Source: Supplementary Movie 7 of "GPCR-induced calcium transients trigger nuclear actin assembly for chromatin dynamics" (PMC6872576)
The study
The authors film living mouse NIH3T3 fibroblasts carrying a fluorescent actin probe in the nucleus, stimulate them with receptor ligands or with drugs that raise intracellular calcium, and ask how actin inside the nucleus responds.

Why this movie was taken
It is a close view of one nucleus, with the nuclear edge marked, during treatment with the calcium ionophore A23187 (750 nM in the methods), which raises intracellular calcium. Green is nAC-GFP, stably expressed: an anti-actin nanobody (actin chromobody) with a nuclear localization sequence; it is spread evenly when no filaments are present. Red is Lamin-Chromobody-mCherry, transfected, which detects Lamin A/C just beneath the inner nuclear membrane. Single panel with both colours merged. Frames are 1.5 s apart; the printed clock (min:s) runs from 00:00 to 02:01. The label 'A23187' is absent from the first frame and present in the last; the exact time of addition is not stated. Part of the movie is slowed 5 times, and the authors added arrowheads. Scale bar 5 µm.

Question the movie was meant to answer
Does the distribution of the nuclear actin probe change during A23187 treatment, and if so when, where relative to the lamin signal, and for how long?

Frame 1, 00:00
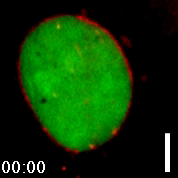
This fibroblast nucleus keeps a pool of actin that is largely monomeric at rest, supplied by importin-9 and drained by exportin-6 in other work. Monomers bind regulators such as the transcription coactivator MRTF-A [PMC6694222], so polymerising even part of the pool could alter gene expression. The nanobody binds actin whether monomeric or filamentous [PMC6675784], so it reports assembly only by becoming concentrated where filaments form. Lamin A/C forms the meshwork beneath the inner nuclear membrane and marks the edge. The experiment will let calcium into the cytosol with A23187; calcium can probably reach the nucleoplasm through the nuclear pores. There it could release the formin INF2, which later work places with SUN2 in the nuclear envelope [PMC11549082].

For now the nucleus is at rest, with no drug label shown. The actin probe fills the nucleoplasm almost evenly, with no fibres, mesh or rim inside the lamina. Its mild unevenness probably reflects chromatin or other bodies that exclude the probe. A single frame cannot tell whether the few small dark spots are such bodies or are optical. The lamina is a thin, smooth, nearly continuous outline around an oval nucleus. Lamin spots at the edge and fainter ones across the interior may be folds of the envelope or probe aggregates; because they already exist, they should not be mistaken later for actin assembly.

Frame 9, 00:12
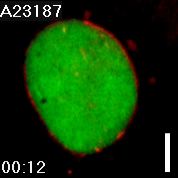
The nucleus has now been given the ionophore, but its actin has not visibly responded. The drug label first appears at 00:07, and about five seconds later the nanobody still fills the nucleoplasm almost evenly, with no filaments and no rim beneath the lamina. A23187 must first mix through the medium, insert into membranes and carry calcium in, so calcium has probably not yet reached the level that triggers assembly. Calcium itself is not measured here, so a rise already under way remains possible.

The lamina keeps its smooth oval outline. The nucleus and the lamin spots outside it shift together by under a micrometre, so the sample moved, probably disturbed by the drug addition; the nucleus did not migrate. Internal lamin spots look slightly sharper, probably from a small focus change. The two clearest dark spots stayed put while the nucleus moved beneath them, so they are probably optical and not bodies that exclude the probe.

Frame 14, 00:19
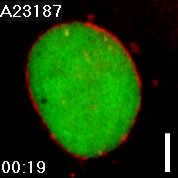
The nuclear actin pool is still almost wholly unassembled about twelve seconds after the drug label appeared. The nanobody remains nearly even through the nucleoplasm, with no fibres and no enrichment beneath the lamina, and its faint mottling is no stronger than the flicker from moment to moment. One tiny spot close to the lamina near the lower pole has become a little brighter since 00:18. It could be a first cluster of filaments, but at this strength it is barely above the flicker. Either calcium has not yet risen enough inside the nucleus, or it has risen and the steps between calcium and nucleation, probably the release of an inhibited nucleator, are still under way. In a companion recording of a thapsigargin-treated fibroblast with a calcium reporter, calcium began rising well before nuclear filaments built up, which favours the second reading; here the two cannot be told apart.

The lamina keeps its oval shape, so the nucleus has not measurably swollen or contracted. The nucleus and the lamin spots outside it move together by roughly half a micrometre, slowing toward the end, as expected of a sample settling after a disturbance. One internal lamin spot sharpens while another fades, probably a slight focus change. The clearest dark spots again stay put, supporting an optical origin.

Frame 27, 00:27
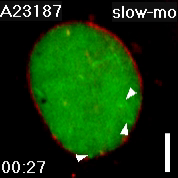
Actin in the nucleus has begun to polymerise, roughly 16 to 18 seconds after the drug label appeared. The nanobody is still nearly even at 00:22. At 00:23 a faint thread can just be made out, and by 00:25 to 00:27 it is about 3 µm long and crosses the nucleoplasm inside the lamina, too long and persistent to be flicker. Small spots and patches strengthen close to the lamina on both flanks, and the spot near the lower pole persists.

The thread begins beside an internal lamin streak, and the nanobody also gathers at an existing internal lamin spot. If these are envelope folds, assembly may start at the inner nuclear membrane there as well as at the rim. Calcium probably releases an envelope-linked formin, though no nucleator is seen here. INF2 is the strong candidate: in companion recordings A23187 produced filaments in some control nuclei but not visibly in INF2-knockout nuclei. The authors' arrowheads, which mark filament tips they trace to the envelope, appear at the rim at 00:23, and the one on the flank moves inward. I will call this the first-marked flank. Its filament is too faint to measure on its own. The display is rescaled to the brightest point in each frame, so the dimmer background does not measure recruitment. The lamina keeps its shape.

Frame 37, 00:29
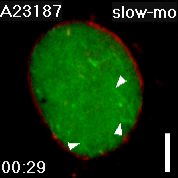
Actin filaments are now lengthening into the nucleoplasm from the lamina. Near the first-marked flank, the faint enrichment has become a thread that can be followed for roughly 4 µm by 00:29, and a shorter one points inward below it. The authors' arrowheads track ends advancing from that flank and from the lower pole. Two of them move about 2 µm in some 3 s, roughly 0.6 µm per second, and the third under 1 µm. This is a fast pace that a formin driving elongation at filament ends could probably sustain; the study's own simulation assumes 1.5 µm per second. A filament turning or entering the focal plane could mimic some of this growth.

Beside the internal lamin streak, the nanobody now concentrates in a brighter segment in line with the streak, while the thread running away from it holds its strength relative to the surrounding nucleoplasm. So actin is being added at the streak without visible loss from the thread. A compact bright spot has also appeared nearly 3 µm inside the lamina of the first-marked flank; it could be a small cluster or a filament seen end-on. The nucleus keeps its shape.

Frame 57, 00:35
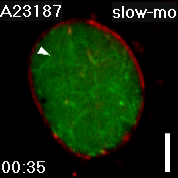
Actin assembly has spread from a few sites to much of the nucleus, converting part of the monomer pool into a loose network. The authors' arrowhead follows one filament from the first-marked flank to the centre of the nucleus by 00:33, about 6 µm in 9 s since it left the rim. Around 00:31 the threads lie mainly near that flank and the internal lamin streak. By 00:34 to 00:35 they also cross the centre and the opposite flank, several of them 2 to 4 µm long. At the opposite flank a curved thread now reaches inward from the lamina. Its arrowhead advances about 3.5 µm in some 4 s but slows from about 2 µm to under 0.5 µm per frame. That filament may be meeting a barrier, losing its formin, or running short of monomers.

Filament contrast against the surrounding nucleoplasm rises steeply after 00:33. Nanobody beside the internal lamin streak stays concentrated throughout, so that early site is stable. Threads in the centre without visible lamin contact need not have formed there: the marked filament shows that one can grow in from the rim. Others could come from the envelope above or below. The nucleus keeps its oval shape.

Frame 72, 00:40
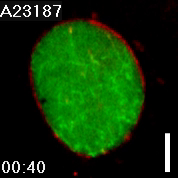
Actin is still assembling, and the network now looks denser and more clustered, with short segments and patches gathering near the first-marked flank and the lower pole. Filament contrast nearly doubles between 00:33 and 00:37. By 00:37 a kinked thread at that flank reaches about 3 µm inward from the lamina and is still there at 00:39. Another thread runs 2 to 3 µm from an internal lamin spot near the upper pole. It has been faintly traceable since about 00:33, which supports assembly at envelope folds as well as the rim. Threads in the centre change pattern within about two seconds, so they are probably turning over, bending or leaving the focal plane. On the opposite flank, the arrowhead advances only about 1 µm after 00:35; that filament has probably slowed.

At 00:40 every structure, including the compact bright spot, loses contrast together. A momentary blur or slip of focus explains this better than sudden disassembly, and the accompanying brighter background follows from rescaling of the display. The nucleus keeps its shape.

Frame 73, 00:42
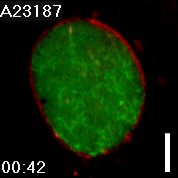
The nucleus is keeping its actin network about 35 s after the drug label appeared, and the structures blurred a moment ago are sharp again, so nothing had been lost at 00:40. Patches beneath the lamina at the lower pole and the mesh toward the first-marked flank persist. The nanobody segment beside the internal lamin streak holds its strength and now appears continuous with a thread leading toward the upper-pole thread, so one of the earliest assembly sites has been joined to the network. A curved thread about 2 µm long becomes clearer around an internal lamin spot on the opposite side without visibly touching it, so it need not have started there. Persistent regions with changing threads suggest continuing assembly alongside disassembly, though filaments bending through the focal plane would look similar.

The bright nanobody spot roughly 3 µm inside the lamina has lasted since about 00:27. It is therefore a real structure, either a small cluster or a filament seen end-on. The nucleus keeps its shape.

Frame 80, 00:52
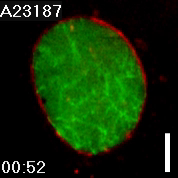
The nucleus is consolidating its actin into longer, clearer filaments about 45 s after the drug label appeared, and the network is now about as strong as it has been. From 00:48, threads about 3 µm long stand out in the interior and last through several frames, unlike the flickering segments seen earlier. By 00:52 some meet or cross in a mesh near the first-marked flank. A kinked thread also persists near the lower-pole lamina. Individual filaments are finer than the microscope resolves, so the stronger threads are probably bundles, formed as filaments align or become crosslinked.

The thread near the upper pole, already present for some 15 s, grows stronger and reaches roughly 4 µm by 00:49. Its outer end first met the internal lamin spot but now passes beside it to the rim, so it either pivoted or was replaced by a neighbour anchored at the envelope. The segment beside the internal lamin streak has disappeared since about 00:46. The bright nanobody spot fades after 00:49, some 20 s after it became obvious, so even compact structures turn over.

The nucleus drifts slightly with external lamin spots, keeping its shape.

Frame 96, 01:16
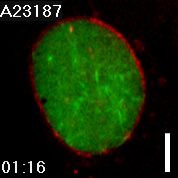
The nucleus is now beginning to lose actin filaments faster than it replaces them, so the network is thinning about 70 s after the drug label appeared. Filament contrast is greatest until about 00:58 and by 01:16 still keeps roughly four fifths of that. Until 01:04 the network is still remodelling: new threads stand out near the first-marked flank, including one running inward from the lamina. From 01:09 the mesh there and at the lower pole gives way to fewer, more isolated segments. The flank thread is still clear at 01:12 but much weaker by 01:16, and the nanobody patches beneath the lower-pole lamina have faded.

Loss is uneven. The 4 µm thread near the upper pole lasts until 01:12, then weakens. A 1.5 µm central segment strengthens to 01:16 and a curved thread near the lower flank remains, perhaps as bundles: crosslinking slows cofilin disassembly in purified systems [PMC10949937]. A compact spot on the opposite flank persists from about 00:55.

Calcium has probably fallen enough to let the nucleator become inhibited again while cofilin dismantles filaments, but neither is measured here. In the companion thapsigargin recording, nuclear actin fell as calcium fell. Internal lamin spots stay visible, arguing against a large focus shift. The nucleus keeps its shape.

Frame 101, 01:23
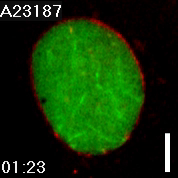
The nucleus is losing its remaining actin quickly about 76 s after the drug label appeared. Filament contrast drops by roughly a third between 01:16 and 01:23, even though a few threads persist or sharpen near the lower pole. The central segment thins from 01:19 and is only a short remnant by 01:23. The curved thread near the lower flank stays traceable until 01:22, then weakens, so these possible bundles were not durable. The compact spot disperses after 01:18. The thread near the upper pole is weaker but still traceable, making it one of the longest-lived structures. Meanwhile a segment of about 1.3 µm sharpens left of centre by 01:19 and persists.

Beneath the lower-pole lamina, a thread already faint at 01:16 stays clear over about 2.5 µm, and another extends from the opposite side from 01:19. Calcium may still be high enough to keep some envelope-linked nucleators active there. Filaments sliding or tilting into focus, or a thinning mesh exposing threads it had hidden, would look similar. The lamina keeps its shape.

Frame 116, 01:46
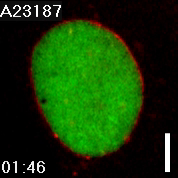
The nucleus has dismantled almost all its visible actin filaments by about 100 s after the drug label appeared, returning the nanobody to a nearly even distribution. Interior filaments go first: the thread near the upper pole fades after 01:28; the segment left of centre, with a bright spot at its end at 01:27, has nearly faded by 01:31; and the branched-looking thread on the opposite side shrinks to a spot by 01:35. Near the lower pole, an oblique thread roughly 3 to 4 µm long survives longest, still clear at 01:45 and barely traceable at 01:46.

Several internal lamin spots persist, so a focus shift is unlikely to explain the loss. The network therefore lasted about 80 s although the label stays on, suggesting the response ends without drug removal. Calcium-triggered INF2 actin elsewhere in the cell also reverses within minutes of ionophore treatment [PMC5140269]. Calcium pumps probably lower calcium, or the nucleator becomes inactive, while cofilin probably helps return monomers to the pool. The nucleus keeps its oval shape.

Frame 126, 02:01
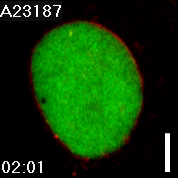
The nucleus has settled back to a largely unassembled actin pool and shows no second round of polymerisation, although the drug label stays on. The last trace is a segment of under 2 µm near the lower pole, on the line of the oblique thread. It is faint at 01:49, clearest at 01:52 and gone by 01:55, so it is probably a remnant, or a brief regrowth, of that filament. Otherwise the nanobody remains nearly even to 02:01, without a rim beneath the lamina. Small signals near the internal lamin streak and at the lower-pole lamina brighten and fade without extending into threads, so they are weak evidence for new assembly. Filaments too short or sparse to resolve could remain.

The response was therefore a single reversible pulse, visible from about 00:23 to 01:46 apart from that remnant, with early threads near the lamina and internal lamin structures. Calcium has probably fallen, or the nucleator has become insensitive to it; a calcium reporter would distinguish these. If monomers have returned to the pool, MRTF-A could be bound again, so any effect on transcription would depend on this brief window. In other work such calcium-triggered nuclear actin promotes clustering of active RNA polymerase II [PMC11549082]. The nucleus drifts only about 0.1 µm and keeps its oval shape, so the pulse left no obvious lasting deformation.

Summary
The fibroblast nucleus holds an actin pool that is largely unassembled at rest (00:00), so the nanobody is nearly even. A23187 lets calcium into the cell. Calcium, which is not measured here, probably activates a formin at or near the inner nuclear membrane. INF2 is the strong candidate, since a companion recording of INF2-knockout cells shows no clear nuclear filaments after A23187, and later work places INF2 with SUN2 at the envelope [PMC11549082]. After the drug label appears at 00:07, the nucleus shows almost nothing for about 16 s. From 00:23 to 00:27 actin gathers in spots near the lamina and in threads, one of them beside an internal lamin streak. Filaments then extend inward at roughly 0.6 to 0.7 µm per second. One reaches the centre from the rim by 00:33, and by 00:37 a loose network crosses much of the nucleus. It remodels into clearer threads, probably bundles, and is strongest from about 00:48 to 00:58. From 01:09 loss outpaces assembly, most steeply after 01:16, despite a few clear threads near the lower pole around 01:19 to 01:23. The last long thread fades at 01:45 to 01:46, a short remnant is gone by 01:55, and the pool stays unassembled to 02:01. Cofilin probably helps dismantle the filaments. The lamina keeps its oval shape throughout.

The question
Yes, the nuclear actin probe redistributes during A23187 treatment. It changes from nearly even (00:00 to 00:22) to threads and patches at 00:23 to 00:25, is a widespread network by 00:37, has thinned by 01:16, and is nearly even again at 01:46 and 02:01. The visible response lasts about 80 s. The movie answers when and for how long clearly for this nucleus, though the delay is counted from the label and not from a stated time of addition. Each frame is rescaled to its brightest point, so local contrast, not overall brightness, reports assembly. The movie answers where only partly: the 00:27 and 00:29 frames show early actin beside the lamina and internal lamin structures, and one filament can be followed from rim to centre, but one optical plane cannot exclude interior starts. One nucleus without a vehicle control cannot prove that calcium was the cause.

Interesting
Some early actin lies beside internal lamin structures (00:27), and a thread near one of them lasts from about 00:33 to 01:28. Envelope folds could bring nucleation sites into the interior. I am moderately sure of the association and unsure of the origin, since that thread later reaches the rim beside the lamin spot and others show no lamin contact. Fast volumetric imaging with an inner-membrane marker would test it.

The network seems to coarsen before it dissolves: fine threads at 00:42 give way to fewer, stronger segments such as the central one at 01:16. Crosslinkers may bundle filaments that briefly resist severing, as fascin does in purified systems [PMC10949937]. I am moderately sure of the change but not of bundling. Super-resolution imaging and depletion of nuclear alpha-actinin or filamin would help.

Actin disassembles while the drug label stays on. Calcium may fall, or the nucleator may become insensitive. I am fairly sure of the loss, because several internal lamin spots stayed in focus, but not of the cause. In a companion thapsigargin recording calcium peaks about 20 s before nuclear actin and both then fall together, which favours falling calcium, though the drug differs. A nuclear calcium reporter during A23187, a second ionophore dose and cofilin depletion would separate the possibilities.

